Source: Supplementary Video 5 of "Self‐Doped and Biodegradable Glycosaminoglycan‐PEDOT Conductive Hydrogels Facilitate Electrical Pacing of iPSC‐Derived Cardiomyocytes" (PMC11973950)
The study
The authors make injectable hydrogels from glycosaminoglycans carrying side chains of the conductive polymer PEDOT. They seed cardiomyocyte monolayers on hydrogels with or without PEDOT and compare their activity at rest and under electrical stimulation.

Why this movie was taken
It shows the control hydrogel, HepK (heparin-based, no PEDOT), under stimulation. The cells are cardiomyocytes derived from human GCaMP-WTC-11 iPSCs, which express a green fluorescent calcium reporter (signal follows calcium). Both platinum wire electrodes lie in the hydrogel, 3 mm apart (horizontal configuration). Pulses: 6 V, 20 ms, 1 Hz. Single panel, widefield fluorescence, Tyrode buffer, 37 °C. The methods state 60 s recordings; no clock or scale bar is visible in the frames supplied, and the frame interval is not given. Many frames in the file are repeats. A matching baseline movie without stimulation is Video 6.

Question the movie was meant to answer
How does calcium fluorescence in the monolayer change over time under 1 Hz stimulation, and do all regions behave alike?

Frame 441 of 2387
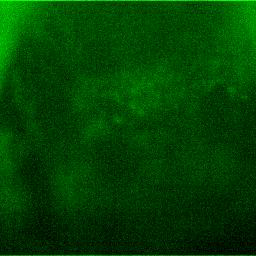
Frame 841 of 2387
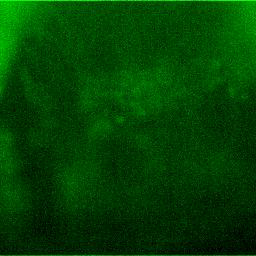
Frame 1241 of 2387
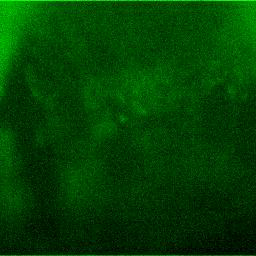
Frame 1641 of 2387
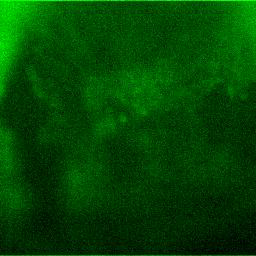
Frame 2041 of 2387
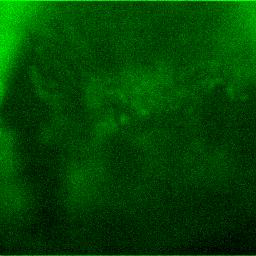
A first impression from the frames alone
Calcium beats stay synchronous across a gap that opens during the recording. Seen: the patches along the field edge and the corner stay almost in place while the strand and the lower patch move inward, so the dark band between them widens along much of that side. The regions on both sides still brighten together in late beats (frames 2113 and 2317), and the notes report no skipped beat. Inference: if the gap breaks cell contacts, direct excitation by the field is a simple way to keep both sides in step, and the gap becomes a natural test of field capture against gap-junction spread. A bridge outside the field, below focus or with little reporter could also keep them coupled, and Video 6 regions fired together without pulses.

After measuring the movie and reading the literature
Retracting heart-cell sheet keeps beating in step
In one movie of electrically paced heart cells, part of the cell sheet pulled away from its rim and a hole opened, yet both sides kept beating together, most simply because glowing tissue still seemed to join them below and above the hole.

What decides the first reader's idea was never recorded: pulses were not switched off after the gap opened, and the baseline movie came before stimulation. No stain shows cells or junctions across the gap.

What is seen, in one movie, is a paced cardiomyocyte sheet drawing inward from the left. A strand moves 30-43 px and slows with a time constant near 16 s, while the right half stays within 1 px. This starts in the first ten beats, earlier than frame 441. The lower gap was already there before pacing; the new part is an upper hole that joins it.

Both sides keep time. Six of six well-lit regions show 59 of 59 beats. The left patches trail the sheet by 4-15 ms, and patch 1 by 11 ms throughout. Delays of 10-50 ms added to the data were recovered. Lag changes of 10-14 ms in patch 2 and the corner occur as a step where the sampling phase slips, so I read them as sampling effects, though real shifts below about 15 ms cannot be excluded.

The inference to field capture is not supported, because the gap does not visibly cut the field. Repeated with the image border excluded, rim patches and sheet stay joined below the gap at 28-29.5 in every epoch, against a floor of 5-8; corner and sheet stay joined above it at 22-24. This corrects my first measure, which placed the stronger link above. The links are blurred light, so living contact is inferred. One local link, patch to corner, weakened to about 20 mid-movie. The same regions also beat together without pulses before the upper hole opened, despite the lower slit. Against this, a hazy top region changed its order of activation under pacing, so field capture may contribute.

Retraction accompanied pacing in 2 of 2 horizontal pairs: 90th-percentile displacement 14.2 against 2.2 px in HepK and 10.8 against 1.4 px in HepK-PEDOT. The vertical pair does not support it, because its baseline moved too (10.8 px median, mostly a field shift). HepK tissue also shifted between baseline and stimulated movies (6-8 px), so motion had probably begun earlier. Contractile pull is inferred; an effect of pulses on the gel is untested.

The paper defines pacing as synchrony and reports a few unsynchronized HepK clusters; the passages, Figure 4 and supplements I examined do not describe retraction. The nearest outside paper opened, PMC9299844, released such sheets on purpose. What is left as new is one measured case, so interest is low.

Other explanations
1. Direct field capture of both sides as the main cause of synchrony after the opening: about 15%. For: every beat follows 1 Hz, and the hazy top-middle region leads the sheet by 15 ms at rest but lags 20-26 ms when paced, so pacing may change activation order. Against needing it: synchrony without pulses in V6 and persistent optical bridges. It may act together with coupling.

2. Coupling only through tissue outside the field or below focus: about 10%. Not testable here.

3. Left signal is scattered sheet light: excluded for the patches by amplitude.

4. Gap is drift or defocus: excluded by stationary reference regions.

5. Conduction slows as the gap opens: not supported; lag steps follow sampling-phase slips at beats 23 and 33, but changes below about 15 ms are unresolved.

6. On the separate question of what opened the gap: gel deformation, heating or electrolysis at 6 V is not excluded (about 20%); contractile retraction is preferred by inference only.

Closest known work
PMC11973950 (opened; nearest): same movie, reports 1 Hz pacing as synchrony and a few unsynchronized HepK clusters. Left as new: only the measured retraction and synchrony around this one hole.

PMC9299844 (opened, passages): hiPSC-cardiomyocyte sheets contract before and after deliberate release from a thermosensitive dish. Same: cell-sheet contraction after loss of attachment. Differs: release was not during pacing, and no synchrony across an opening hole appears in the passages read.

PMC4452796 (opened, keyword passages only): rat monolayer activity depends on substrate; the search for detachment, gap and synchrony found nothing relevant.

PMC3614864 (listing only): field-stimulated neonatal rat cardiomyocytes follow pacing, then return to their own rhythm; no gap mentioned.

PMC7511828 (listing only): motion of hiPSC-cardiomyocyte sheets under pacing; no retraction mentioned.

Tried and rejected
My first bridge measure did not exclude the bright image border and I credited the patch-to-sheet link to the route above the hole; repeated without the border, the stronger link runs below the gap, and the upper link is weaker (22-24, not 28). Corner lag shift of 14 ms and patch 2 shift of 10 ms: attributed to sampling phase, with saturation in the corner. The lower bridge lag (12-16 to -1 ms) and lower patch lag (0 to -5 ms) also change across the slip and are not read as biology. Top-middle order reversal: a lead only, since the region is dim and hazy. Automatic gap edges at rows 75-105 before beats 15-25 latched onto inner dark holes. Automatic counts below 59 in the two gap boxes (16 and 42), the V7 isolated blob (38), V1 blob (57) and V2 blob (11 of 31) were not resolved: emptied boxes, motion or dim signal are likely, but skipped beats there were not excluded. V7/V8 displacement: confounded by an 11 px baseline shift. A check failed partway; only its kymographs were used.

